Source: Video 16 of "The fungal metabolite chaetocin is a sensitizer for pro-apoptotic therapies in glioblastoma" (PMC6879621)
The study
The authors treat human glioblastoma cell lines with chaetocin, a fungal metabolite that inhibits histone methyltransferases unselectively, alone or together with other drugs, and test how the cells respond.

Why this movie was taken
It is one of a set of four (Videos 13-16: control, chaetocin alone, WEHI-539 alone, both drugs) that goes with the cell viability assays. This one is the two-drug condition: U87MG cells given chaetocin (100 nM) and WEHI-539 (1 µM, a BH3 mimetic that inhibits the protein BclXL) at the same time. The image is a single greyscale transmitted-light panel; no fluorescent marker is described for this experiment. Filming was on an inverted microscope with a 10x air objective at 37 °C and 5% CO2, started right after the drugs were added, with one frame every 5 min for about 24 h (288 frames). No clock or scale bar is visible in the two frames checked.

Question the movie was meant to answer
How do the shape, behaviour and number of surviving cells compare over 24 h with both drugs present, relative to the other three conditions?

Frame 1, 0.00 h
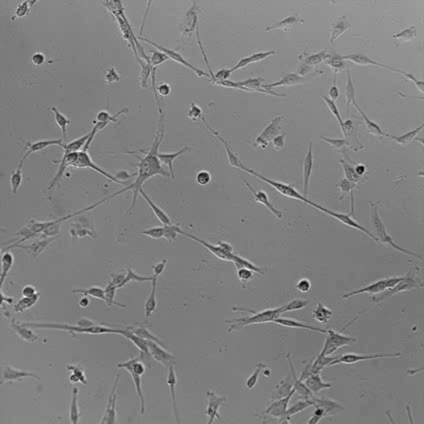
These are U87MG glioblastoma cells, a mesenchymal-like line that grips the dish through integrin adhesions and pulls itself into spindles with actomyosin, while microtubules support its long processes. Most cells here are still attached and spread. Many are bipolar or branched, and their thin processes reach neighbours to form chains and small clusters, with plenty of open substrate between them. Holding such a shape takes ATP, intact adhesions and a working cytoskeleton, so it is a useful sign of viability.

The experiment probes how these cells restrain apoptosis. BclXL normally holds pro-apoptotic BH3 proteins and activated BAX/BAK in check at the mitochondria. WEHI-539 occupies its binding groove, while chaetocin inhibits histone methyltransferases and, in other work, also raises oxidative stress. Together they might push mitochondria past the point of outer-membrane permeabilisation and caspase activation, but this unlabelled view can report only shape, movement and detachment.

Filming began just after drug addition, so this is essentially the baseline. A minority of cells are already round and compact, which could mean mitosis, loose attachment or death. A few are shrunken with knobbly edges, more suggestive of injury. These probably predate any drug effect and should be discounted when later losses are counted.

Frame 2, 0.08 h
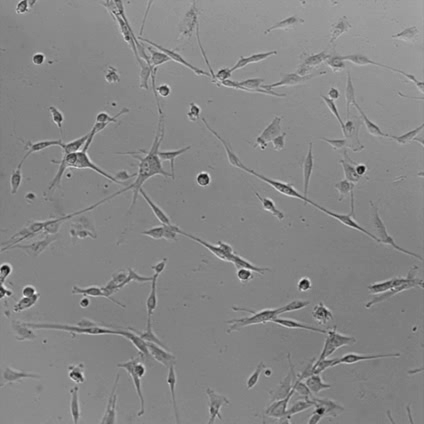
A few cells rapidly let go of the substrate at one end while most stay spread, so this is turnover of adhesion and shape rather than collapse of the population. Near the upper right, a small tapered cell draws in its process and becomes round. At the right edge, one member of a spindle pair pulls in its long outer end, and a bipolar cell near the centre shortens its upper process. Such recoil within five minutes fits adhesions releasing under actomyosin tension. Other cells gain reach: a spindle at lower left now extends a process down to the cluster below it.

Five minutes is probably too short for altered histone methylation to change gene expression and then shape. BclXL inhibition can act sooner, but normal migration, mitotic rounding or stress from drug addition explain these few cells equally well. The large branched cells and long chains hold firm, so there is no sign yet of widespread death. Several already compact, knobbly cells still change outline, suggesting active blebbing.

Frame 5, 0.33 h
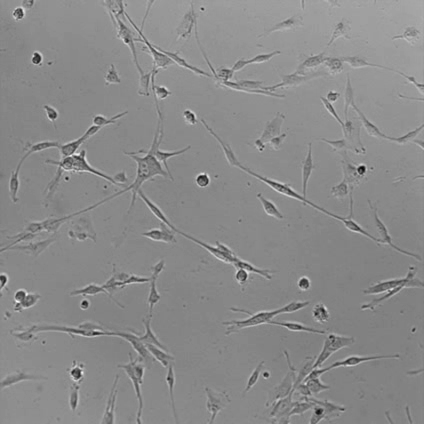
The cells keep remodelling in both directions, and there is still no general collapse. In the branched cluster at left, the large cell loses its link to the chain above it. The process still holds at 0.25 h, but by 0.33 h it has pulled back to a short, knobbly stump while the cell's other arms stay anchored. So abrupt a recoil suggests a tip adhesion gave way under actomyosin tension. The small cell just above the cluster shortens its tail, and a flat cell at upper right draws in and becomes ragged.

Other cells spread again. The round cell beside the upper chain becomes angular and puts out points, a knobbly cell to its left becomes triangular, and a lumpy cell near the centre smooths into a spindle. Rebuilding adhesions and protrusions implies working actin and energy supply, so I was too quick to read knobbly edges as injury: some blebbing is reversible. Cells that stay round and keep blebbing, as at lower left, remain ambiguous. A drug effect cannot yet be separated from normal turnover.

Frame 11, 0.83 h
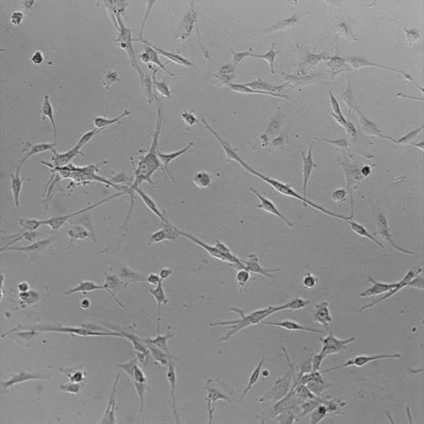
Membrane blebbing now appears on well-anchored cells, but spreading continues elsewhere, so the population is still not collapsing. The large cell of the left cluster turns its short stump into a ragged margin and, from about 0.58 h, sheds or pushes out small beads along its lower edge. By 0.75 h the big branched cell beside it has withdrawn its left arm, and similar beads fringe that side while its other arms hold. This could be blebbing, where cortical myosin pressure lifts the membrane off its actin, or remnants left on retraction fibres. Early caspase-driven contraction is possible, but neither cell has rounded up or detached.

In the chain below, one elongated cell compacts within about ten minutes, by 0.50 h, and its neighbour rounds by 0.83 h. Meanwhile, a compact cell at upper left stretches into a spindle, and a small cell near the centre lengthens both processes, which shows that adhesion and actin assembly still work there. Any drug effect remains unproven.

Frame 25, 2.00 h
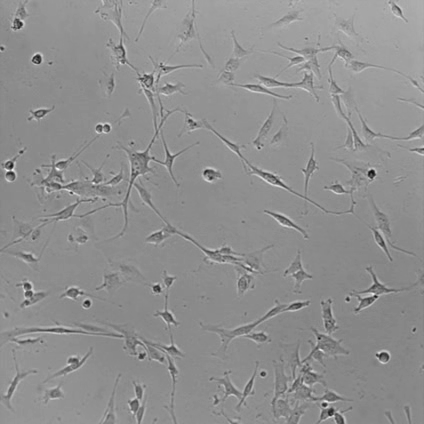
A U87MG cell completes a division with both drugs present, so the machinery for mitosis still works at two hours. The outer cell of the upper-left chain rounds by 1.00 h, still tethered by thin retraction fibres, elongates at 1.58 h and is two touching round daughters by 1.67 h. Chromosomes are invisible here, but this sequence fits anaphase followed by actomyosin-ring cleavage. About 40 minutes from rounding to cleavage shows no obvious mitotic delay. In other work, prolonged mitosis makes cells lean more heavily on BclXL (PMC5008013), so this quick passage may spare it; daughter survival is still untested. Two linked spindles near the left edge also round up together at 1.92 h, perhaps entering mitosis.

The beaded cell in the left cluster instead flattens broadly as most beads disappear, which weakens my suggestion of early caspase-driven contraction. Nearby, the large branched cell extends a curved process toward the knobbly cell at its right. Round cells below the central chain and farther right respread, while a lower-right spindle rounds by 1.58 h, for mitosis or detachment. Overall, shape turnover continues without net loss.

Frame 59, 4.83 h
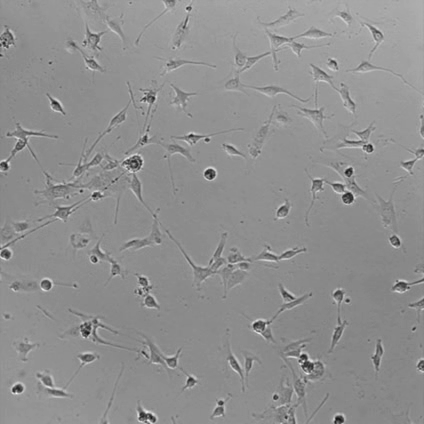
Large, well-anchored cells are now collapsing one after another, which is the first pattern here that looks like apoptosis. The long lower-left spindle pulls in its tip from 3.00 h, beads along its length by 3.25 h and ends as a dark, granular mass. The long cell right of centre blebs by 3.91 h; its processes break into beads while its body is reeled along them, and by 4.33 h it is a dark, lumpy ball near its former far end. Two branched cells go fastest: one at lower centre is spread at 4.08 h and a beaded mass by 4.25 h, and the large one still holds its arms at 4.50 h but is a knobbly ball by 4.66 h. Caspase-cleaved ROCK1 drives such contraction in other cells (PMC8087448); BAX/BAK activation upstream is my inference. Staggered onsets and abrupt collapses fit cells crossing a mitochondrial threshold individually.

Division continues meanwhile. The first pair of daughters has spread by 2.91 h. The lower-right round cell cleaves at 2.50 h, a cell at the head of the central chain at 3.08 h and probably one of the left-edge pair by 3.00 h, and their daughters respread. Another round cell on that chain flattens by 4.66 h without cleaving. Without the control, drug causation stays unproven.

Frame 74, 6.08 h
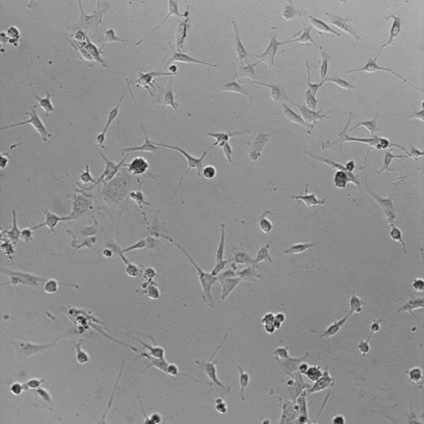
Collapse spreads to more anchored U87MG cells, and earlier casualties do not recover, which strengthens the case for apoptosis. The lower-left granular mass has broken into beads, like apoptotic bodies, beside an arm still stuck to the dish, while the former large branched cell remains a knobbly ball. Right of centre in the lower field, two spread cells and their rounded neighbour contract stepwise into a tight, lumpy cluster by 6.08 h. Below the knobbly ball, another cell keeps a spindle shape until 5.83 h, then becomes a beaded remnant. This long wait and quick execution fits switch-like caspase activation, though caspases are inferred.

Rounding alone is still not death: the outer cell of the central chain breaks its tether, is round at 5.66 h and is a spindle again by 6.08 h. To its upper right, a small spindle merges visually into a dark, rounded neighbour, leaving one lumpy mass; engulfment or joint collapse could explain this. Many spread cells persist, so the response is heterogeneous.

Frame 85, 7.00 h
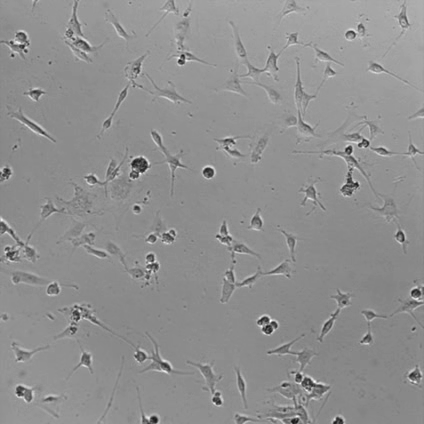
The culture keeps splitting into cells that break down and cells that still crawl. Beside the right-hand spindle, the dark, granular ball left by the long cell that collapsed near 4.3 h keeps its compact outline until about 6.50 h, then becomes irregular and by 7.00 h is a ragged mass on a narrow stalk. This fits late apoptotic fragmentation or secondary necrosis, although a pull from the spindle could also stretch it. The spindle itself survives the contact and reaches the flat cell below. The knobbly ball and the four-lobed cluster do not respread, supporting death over reversible rounding.

Left of that flat cell, a small spindle rounds by 6.50 h, puts out new protrusions by 6.66 h and elongates along a different axis by 7.00 h, so actin and adhesions can still repolarise. At lower right, the two daughters of the 2.50 h division, which had rounded at the ends of a shared tether, flatten again, so both are alive more than four hours after cleavage. The central chain's long process disappears by 6.66 h, probably through retraction. An upper-right cell has stayed round since about 6.41 h; mitosis and early death remain possible.

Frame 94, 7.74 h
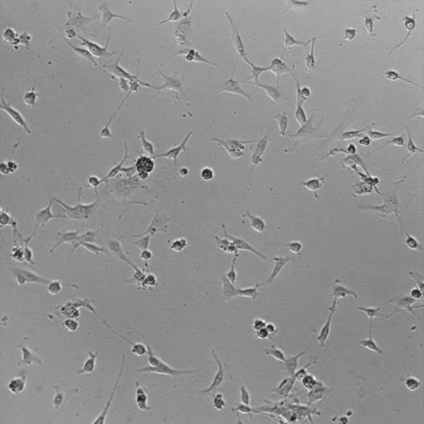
The long right-hand spindle beside the ragged mass loses its grip at both ends, but it is still alive. At 7.00 h it stretches between a long side process and the flat cell below; the side process has shortened to a hook by 7.33 h, and the other end draws in against the ragged mass from 7.58 h. At 7.74 h its body is shorter yet smooth and unbeaded. The string of beads beside it belongs to the older mass, which is still stuck to it. This fits adhesion release and actomyosin recoil better than apoptosis; a stress passed on by the dying neighbour is only a guess. The collapsed remnant at lower left flattens into ragged pieces and its old arm thins, while the cell beneath it rounds up, so dead material is breaking down without recovering.

Living cells still repolarise. Near the left-centre, a rounded cell beside a lumpy one starts spreading by about 7.24 h and is triangular by 7.49 h; its partner stays compact and blebbed. The flat cell farther left pulls its margins into arcs between anchored points by 7.66 h, as actomyosin tension would produce.

Right of centre, a spindle rounds between 7.66 and 7.74 h, its fate unknown. The upper-right round cell shows no clear division, which makes simple mitosis less likely.

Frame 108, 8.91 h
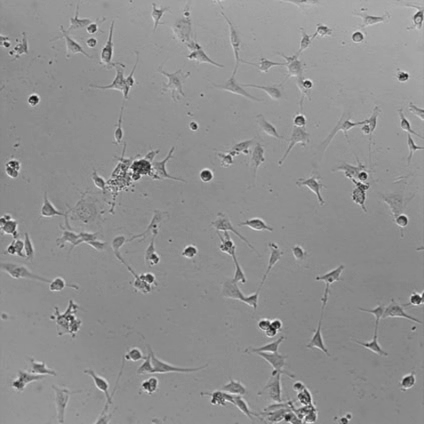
Another well-spread U87MG cell dies by rapid contraction and beading. The broad, flat cell beneath the knobbly ball is still anchored with concave, tensed edges at 8.49 h; by 8.74 h it has drawn in, and by 8.91 h a lacework of beads lies there, probably including the adjacent spindle. Contraction followed by fragmentation again fits apoptosis, with caspases inferred. The knobbly ball loses its compact outline from about 8.33 h, consistent with late breakdown after hours without recovery.

The neighbour that had pulled its margins into arcs behaves differently. Its body widens from 8.33 h, its arms fade, and by 8.74 h it is a thin, granular disc. This could be extreme spreading or lost contractility, or membrane rupture leaving a ghost; refilling of its outline would favour the living options.

At right, a tailed cell rounds by about 7.91 h and has not respread. Elsewhere, a compact cell right of centre becomes a spindle, and several chains persist, so adhesion and motility survive in many cells.

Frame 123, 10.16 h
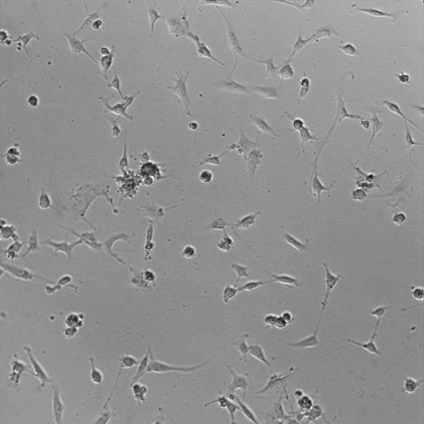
The flat granular cell at left recovers visible tension, so my lost-contractility and membrane-ghost ideas no longer fit well. It is still a faint disc at 9.33 h, pushes a process downward by 9.74 h and at 10.16 h pulls its margin into deep arcs between anchored points. That shape needs holding adhesions and actomyosin, so it was probably a living cell spread very thin.

Dead material goes the other way. The lacework beneath the knobbly ball gathers into a compact beaded cluster by 9.74 h, and the ragged lower-left remnant balls up, probably as its last attachments release. The spindle on the ball's right draws in from 9.16 h and is no longer distinguishable, so it may be another casualty.

The upper-right cell, round since 6.41 h, flattens without visible division, which weakens early death there; the compact cell right of centre respreads by 9.99 h. At left, a tethered round cell stretches into a two-lobed shape from 9.49 h: slow cleavage, or uneven contraction in a stressed cell.

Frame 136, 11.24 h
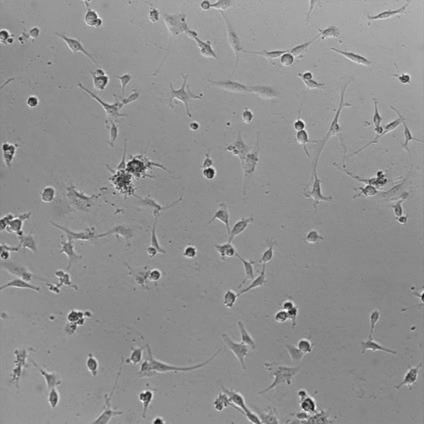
One ambiguous U87MG cell at left now moves toward death, while others contract or rebuild adhesions. The two-lobed cell becomes several knobbly lobes and ragged pieces by 11.24 h, favouring stressed contraction and probable apoptosis over slow cleavage. The flat cell above it is still broad at 10.66 h but draws in from 10.91 h to a compact, granular oval. Its outline stays unbroken, and the beads scattered beside it were already there, left by the cell that fragmented next door, so this is contraction rather than fragmentation. Its earlier tensed arcs showed working contractility, which does not guarantee survival. At the top, a slim spindle persists until 11.08 h and is a blebbed ball by 11.24 h, too recent to call dead.

Near the centre, a compact, lumpy cell elongates by 10.91 h and its neighbours form a chain with it, so blebbing again does not guarantee death. Farther right, the upper cell of a long linked pair loses its far process and draws down against its partner by 10.91 h, probably through rear-end tension after adhesion release. It remains round, its fate unclear.

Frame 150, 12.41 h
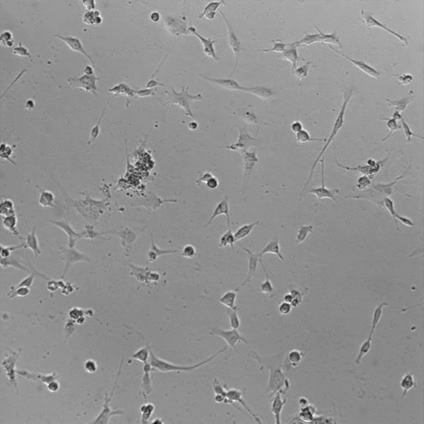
Breakdown of long-dead cells now runs alongside clear recovery in living ones. The knobbly ball draws in its last long right arm by about 11.83 h, then crumbles; with the beaded cluster below it, it forms one granular heap by 12.41 h. Such loosening after hours without recovery fits late apoptotic fragmentation, probably secondary necrosis. At top left, a rounded pair becomes a many-lobed, blebbed cluster, suggesting fresh apoptosis, and the blebbed ball to its right stays compact.

The contracted granular cell at left instead broadens again from 11.66 h into a thin sheet around a speckled centre, probably its nucleus, so its contraction was reversible; whether it regains tension will show how far it recovers.

Above the heap, a small spindle rounds against the branched cell by 11.66 h, hangs from a tether, then breaks free and re-elongates by 12.24 h. The branched cell meanwhile withdraws its long arm and realigns. Round cells under the upper chain and right of centre also respread, so adhesion and actin assembly persist in these survivors.

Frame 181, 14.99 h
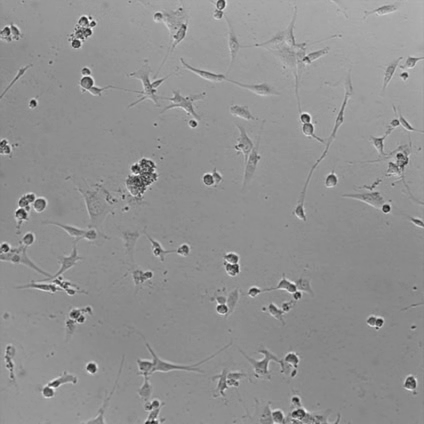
Collapse now reaches neighbouring cells together. Three linked U87MG cells near the centre contract in quick succession: two are compact by 12.82 h, the third stays smooth and elongated until 12.99 h, and all form a knot of lobes by 13.24 h. They smooth out, briefly put out protrusions at 14.16 h, and are two granular balls by 14.99 h. That failed respreading suggests some working actin after the first contraction, so commitment to death may have come later.

The lower-right linked pair are the sisters born at 2.50 h. The lower one beads and contracts from 13.66 h, the upper one rounds by 13.99 h and tries one process at 14.49 h, and both then stay compact, probably apoptotic. Sisters may inherit similar BclXL dependence; their times to death also match in drug-treated leukaemia cells (PMC6303304). Mechanical coupling is an alternative, since the upper cell loses its anchor when the lower one contracts.

At top left the blebbed cluster separates into round bodies, like apoptotic fragmentation, while the spindle below it shortens and becomes a ball by 13.66 h. The heap tightens, and the flat cell beneath it withdraws and is lost from view.

Survivors still generate tension: the thin left sheet regains concave edges, supporting life, and the upper-right chain reorganises around a broad cell with long processes.

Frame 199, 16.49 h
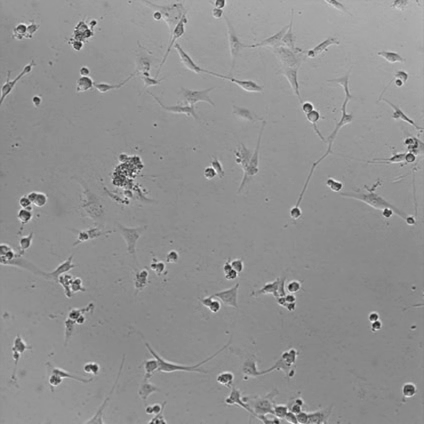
Shrinkage spreads through small groups of U87MG cells, while a minority keep spreading. Left of centre, the spindle tethered to a round cell shortens from 15.49 h, is lumpy by 15.74 h, and by 16.24 h has lost the tether, leaving a compact cell beside the small dark body it already carried. Below the left-hand branched cell, spindles draw in by 15.74 h against a beaded cluster. Those beads are the old remains of the two-lobed cell, so they say nothing about whether the newcomers are dying. The two granular balls near the centre become three-lobed and never respread, supporting my reading of apoptosis, although caspases remain inferred.

The lower end of the long right-hand chain stays elongated until 15.99 h, then rounds by 16.24 h on a taut, thin process; it is too early to call that death. The old heap loosens into separate granules, as expected of late breakdown.

The thin left sheet loses its tensed edges again and turns faint and granular, so its survival is back in doubt. By contrast, a narrow cell beside a round neighbour at lower centre spreads into a tensed triangle, showing working adhesions and actomyosin.

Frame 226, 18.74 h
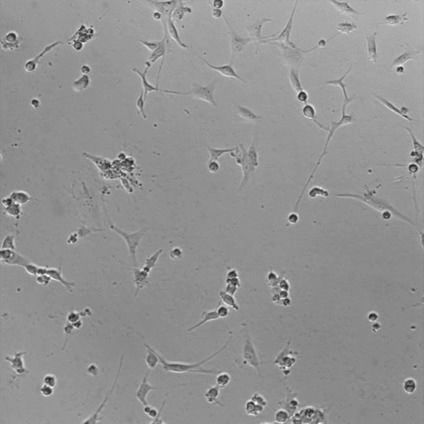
Recovery and collapse still run side by side, and brief rounding again fails to predict death in a U87MG cell. Left of centre, the compact cell is a spindle again by 16.82 h, within about half an hour of its fullest rounding, and leaves the dark body beside it unchanged. At the tip of the left-edge cell, a living cell among the old beads puts out a process by 17.07 h, rounds once more and is a spindle by 17.99 h, joining a chain by 18.74 h while the beads stay inert. Enough ATP, actin assembly and adhesion remain there to repolarise; these are live cells beside debris, not fragments reassembling.

The thin left sheet fades to granules and faint fibre-like traces. Its speckled centre, probably the nucleus, stays in place at 17.24, 17.99 and 18.74 h, so a very thin living cell fits at least as well as membrane rupture. At the bottom edge, cells still spread at 17.24 h become blebbed balls and a granular heap, and right of lower centre a spread cell collapses into a lobed cluster by 17.99 h; apoptosis is likely, with caspases inferred.

The rounded end of the long right-hand chain has not respread. At upper right, a round cell flattens again by 18.74 h.

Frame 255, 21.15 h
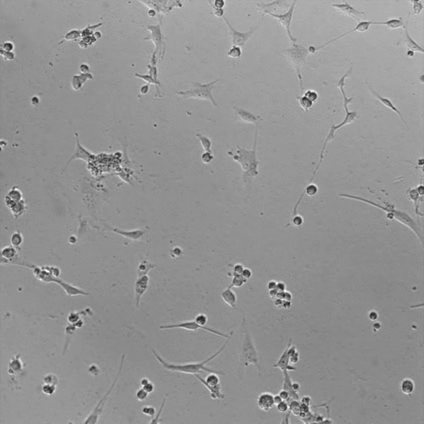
Survivors now often share contacts with dying neighbours, so single outlines mix live and dead cells. At lower centre, a spindle draws in against a round, blebbed partner at 19.15 h, then elongates along a new axis by 19.99 h while the partner stays compact. That needs working actin and adhesion in one cell only. At top left, the tailed round cell moves its body along its process and reaches the apoptotic fragments as a spindle. A spread cell also emerges beside the old heap; contact with debris might include engulfment, but no uptake is resolved.

Contraction continues elsewhere. The small cell beside the long curved spindle rounds by 19.15 h and is lobed by 19.99 h, and the middle cells of the upper chain abruptly draw in at 20.90 h, which could be recoil or early collapse. An upper spindle rounds by 18.99 h, stays smooth for about an hour, blebs by 20.57 h and has not respread.

Right of lower centre, a tensed triangle projects from the cluster I called apoptotic. Its faint outline shows behind the lobes from 19.15 h onward, so at least one living cell was probably there all along.

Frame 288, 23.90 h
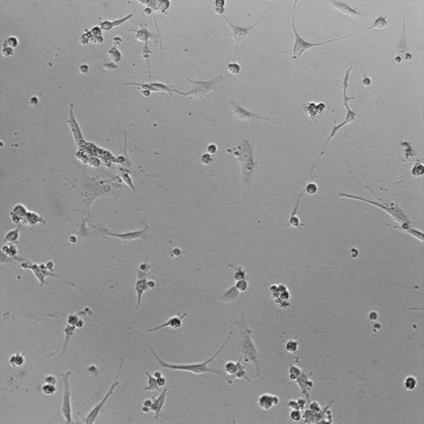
At the end of the day-long exposure, U87MG cells still cross between collapse and recovery, with no single moment of death. A right-hand spindle shrinks steadily from 21.65 h and is a ball on two thin processes by 22.98 h, so its tip adhesions outlast its body's contraction. The tensed triangle by the lower cluster has collapsed into a ball by 21.65 h. The blebbed cluster below the upper-right flat cell breaks into small bodies, consistent with late apoptosis.

Other cells rebuild. The drawn-in upper chain re-extends long processes by 21.65 h, so that contraction was recoil. The ball at the base of the long right-hand chain, round since 16.24 h, becomes pear-shaped on short feet from 23.32 h, so seven hours of rounding was not proof of death, though this respreading is slight. The upper-right flat cell draws into a taut triangle. Below the old heap, the thin left cell pulls arced margins again from 22.98 h around the speckled centre that never left its place, so it was alive and thin rather than ruptured.

Staggered fates probably reflect differing apoptotic thresholds or reserves such as MCL1, whose balance with NOXA sets BclXL-inhibitor sensitivity in glioma stem cells (PMC9587994). Spread cells now cover half or less of the area they held at 2 h. The control and single-drug movies must decide how much of that the combination causes.

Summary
U87MG cells hold their spindle and branched shapes through integrin adhesion, actomyosin tension, microtubules and ATP. BclXL restrains mitochondrial apoptosis, so blocking it while chaetocin stresses the cell should lower the threshold for death. For the first two hours, cells mainly remodelled. Division also continued: one cell cleaved at 1.67 h and at least two, probably three, more between 2.50 and 3.08 h. From 3.25 to 4.8 h, large anchored cells began to contract, bleb and bead, two of them within about ten minutes, and collapse had spread to many more by 8.91 h. Some remains later crumbled into granules, as in late apoptosis or secondary necrosis. Linked neighbours contracted close together in time between 12.8 and 14 h, and spread cells were clearly sparser by 14.99 h. Losses continued to 23.90 h, but survivors still crawled, respread and pulled taut margins. Staggered collapse fits cells crossing a switch-like threshold individually. Apoptosis is inferred from shape, because caspases, mitochondria and membrane integrity were not reported. Several rounded or contracted cells later recovered, and some living cells lay against old debris, so rounding or blebbed outlines alone overestimate death.

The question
Within the two-drug condition, the change is clear: the dense network of spread, linked cells at 0.00 and 2.00 h becomes a mixture of live cells and debris by 8.91 h, and scattered spindles and flat cells among round, blebbed and fragmented ones at 23.90 h. The area covered by spread cells falls to roughly 35-50% of its 2 h value. In the matching movies it does not: it rises by about 10-30% in control (Video 13) and in WEHI-539 alone (Video 15), and falls by at most about a quarter with chaetocin alone (Video 14), where more cells round up but a spread, linked network remains. So this loss exceeds that in each other condition, in line with the two drugs together causing more death than either alone. This is one field per condition and an area, not a tracked count; division, migration across field edges and uncertain round cells all affect it. It cannot by itself establish formal synergy, or show that the extra loss runs through mitochondria.

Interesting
1. *Recovery after rounding.* A compact cell left of centre was a spindle again by 16.82 h, and a ball that had been round since 16.24 h began to put out short feet from 23.32 h. This could be reversible actomyosin rounding or, less certainly, recovery after sublethal caspase activation; the latter, anastasis, is best known after the drug is washed out (PMC5655817), which was not done here. I am confident of the first recovery, moderately of the second, and not of the mechanism. A live caspase-3/7 reporter with single-cell tracking would separate them.

2. *Sisters collapsing together.* The two daughters of the lower-right division at 2.50 h stayed tethered, respread, and contracted within about 20 minutes of each other near 13.8 h. Sisters might share BclXL dependence, and times to death correlate between sisters in drug-treated leukaemia cells (PMC6303304), but loss of the shared anchor could also trigger the second rounding. The lineage is followed directly; the cause rests on one pair. Lineage tracking of many pairs, comparing tethered and separated sisters, would test it.

3. *A very thin cell that regained tension.* The flat cell at left became a faint disc by 8.74 h, formed tensed arcs at 10.16 h, contracted by 11.24 h, spread again, had arcs at 15 h, nearly vanished by 18 h and had arcs once more from 22.98 h. Its speckled centre stayed visible and in place, so I think it was one living cell with fluctuating contractility. A myosin reporter with a membrane-integrity dye would decide.

